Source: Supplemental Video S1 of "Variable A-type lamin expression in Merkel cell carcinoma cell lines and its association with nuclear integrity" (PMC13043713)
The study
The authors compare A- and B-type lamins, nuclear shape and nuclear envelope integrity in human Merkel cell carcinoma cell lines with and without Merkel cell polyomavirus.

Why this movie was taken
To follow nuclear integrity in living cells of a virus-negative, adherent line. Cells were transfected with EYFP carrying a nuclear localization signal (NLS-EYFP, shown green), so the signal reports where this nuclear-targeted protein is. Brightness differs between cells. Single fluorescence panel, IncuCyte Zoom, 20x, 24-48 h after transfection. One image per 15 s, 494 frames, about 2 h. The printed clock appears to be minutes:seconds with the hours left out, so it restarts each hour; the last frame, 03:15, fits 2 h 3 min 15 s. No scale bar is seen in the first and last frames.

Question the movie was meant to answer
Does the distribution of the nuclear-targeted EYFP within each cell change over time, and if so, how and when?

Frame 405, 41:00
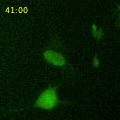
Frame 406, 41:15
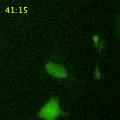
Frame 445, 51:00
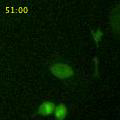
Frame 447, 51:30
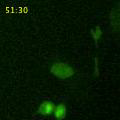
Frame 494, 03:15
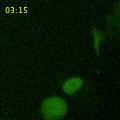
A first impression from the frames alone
Two lobes each concentrate the nuclear reporter, merge again, then lose both concentrated pools almost together. Seen: NLS-EYFP fills the cell at about 1:39:45. The cell rounds, is cleft at 1:47:15, and each lobe builds a bright inner body from about 1:51. The lobes draw into one outline by 1:56:45, and both inner bodies dissolve around 1:58:45. Inference: reporter rising above the cytoplasm for minutes in both lobes could mean import into two re-forming nuclei, then furrow regression and a shared barrier failure. Release to cleavage in under eight minutes is very short for human mitosis, so apoptotic contraction with reporter held on condensed fragments fits at least as well. The near-simultaneous dissolution suggests one cell-wide trigger rather than two independent tears. Neither reading is settled, and a link to the earlier ruptures is only a hypothesis.

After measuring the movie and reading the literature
One cell splits, rejoins, then loses nuclear contents
One skin-cancer cell whose nucleus had leaked repeatedly pinched into two halves that each gathered nuclear marker, then drew back into one ball and lost the gathered marker within about a minute; whether it was dividing or dying is not settled.

This is one event in one cell, in one of four movies. The tests that would settle its cause (chromatin, spindle, caspase, membrane integrity) cannot be run on a single fluorescent channel, and the one usable test, timing, came out against ordinary division.

The lowest cell leaked its nuclear reporter at least seven times before the event (frames 43 to 374). It then drew in, and its nucleus became smaller and brighter. At 399-400 the reporter spread through the cell. The cell centre brightened again as the cell contracted (108 to 153 by frame 408), so a dim surviving nucleus is not ruled out.

At 429-430 a furrow made two near-equal lobes. From about 438-441 a bright body built in each. This is redistribution: bright signal rose from 120 to 175, the share in the brightest 100 pixels from 0.33 to 0.53, and total signal did not rise. The bodies lay across the line joining them in 17 of 20 measurements, but on the cleft-facing side of each lobe. They approached and were no longer resolved as two from frame 467. Between 473 and 477 both sides lost their bright signal together, with total signal steady and the cell swelling. A neighbouring nucleus stayed steady, so focus is not the cause.

The observation is confirmed. The inference of a cell-wide trigger is not needed: the bodies had joined optically before they emptied, so one breach could empty both.

Three causes remain. Aborted division (about 40%) fits the order and the body orientation, but release to furrow took about 7.5 min, against a half-time of 10 min with Mps1 inhibited and 22-26 min in controls. A notched nucleus pinched and refilled (about 30%) fits the cleft-facing bodies and their fusion; nuclear contraction after rupture is published. Death with reporter on condensed chromatin (about 25%) fits the swelling and speed, but poorly explains spreading followed by enrichment.

The ending is probably terminal, but only 4.5 min follow it, and an earlier leak recovered more slowly than that. It resembles one of the paper's two lethal movies, S4, not S3. The paper describes ruptures as reversible in virus-negative lines and lethal in virus-positive ones. Fig. 7 stops at 63:30 and marks another cell; Fig. 8 shows MKL-2; the supplementary captions do not mention this. One cell cannot overturn the paper's contrast. It is a caveat worth following with a chromatin marker.

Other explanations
(a) One notched interphase nucleus ruptured at 399, pinched by contraction, then refilled in both halves (about 30%). For: notched at 40 and 398; central brightness persists at 404-428; bodies face the cleft and coalesce; joint loss follows naturally; PMC4962089 describes nuclear contraction with chromatin condensation after severe ruptures. Against: bodies 14.5 px apart with a valley of 0.46; no sharp nuclear outline at 404-428.
(b) Dying cell with reporter held on condensed chromatin, no division (about 25%). For: prior ruptures, shrinking bright nucleus, swelling end, too-fast timing. Against: reporter first spread for about 10 min and then became enriched in both lobes; one clean furrow rather than many blebs. Late binding to chromatin could still do it.
(c) Thickness, focus or gain artefact (under 5%): total not rising, median flat, neighbour steady.
On joint loss: 1 of 1 event, and the bodies were unresolved for about 8 frames beforehand, so a cell-wide trigger is not required. At top right one of two adjacent bright nuclei leaked alone at frames 84 and 124; whether they share a cell is unknown.

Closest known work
Nearest opened: PMC4962089 (passages): repetitive NLS-GFP ruptures in lamin A/C-deficient cells with nuclear contraction and chromatin condensation; same serial ruptures, but the passages read show no cell cleft, two bodies or joint terminal loss.
PMC13043713 (passages, Figs 7, 8): same movie; lethal rupture with swelling reported only for MKL-1/MKL-2.
PMC2858645 (passages): breakdown-to-furrow half-time 10 min without Mps1, 22-26 min in HCT controls; this cell is faster, unperturbed.
PMC10329659 (passages): failed rupture repair and apoptosis in glioblastoma.
PMC13761373 (passages): bleb and rupture histories through mitosis.
PMC6195577 (passages): mitotic timing only.
PMC5192180, PMC5823655: search abstracts only, failed abscission and binucleation.
Left as new: this one combined sequence in one MCC13 cell.

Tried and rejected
Focus or gain change, repeats, saturation: rejected. The bright/median ratio as a rupture test failed its own control: it rose rather than fell at 5 of the 7 earlier drops (43, 61, 292, 325, 342), because spreading reporter enlarges the mask, so it cannot prove that dispersal at 399 was more complete than before. Slow recovery does not mark mitosis either, since 61-62 was slow. Metaphase band at 404-428: not seen, uninformative at this resolution. Swelling before loss: not separable because of shape change and clipping. Total signal is not constant over the whole sequence (29.6k, 37.2k, about 28k, 31k); it is steady only across the final loss. Split sequence in S2, S3, S4: not seen on sampled frames. S3 lost nearly all reporter from the dying cell (206k to 7k, frames 25-40); S4 kept about 80% (147k to 117k) while growing from 1590 to 2149 px.

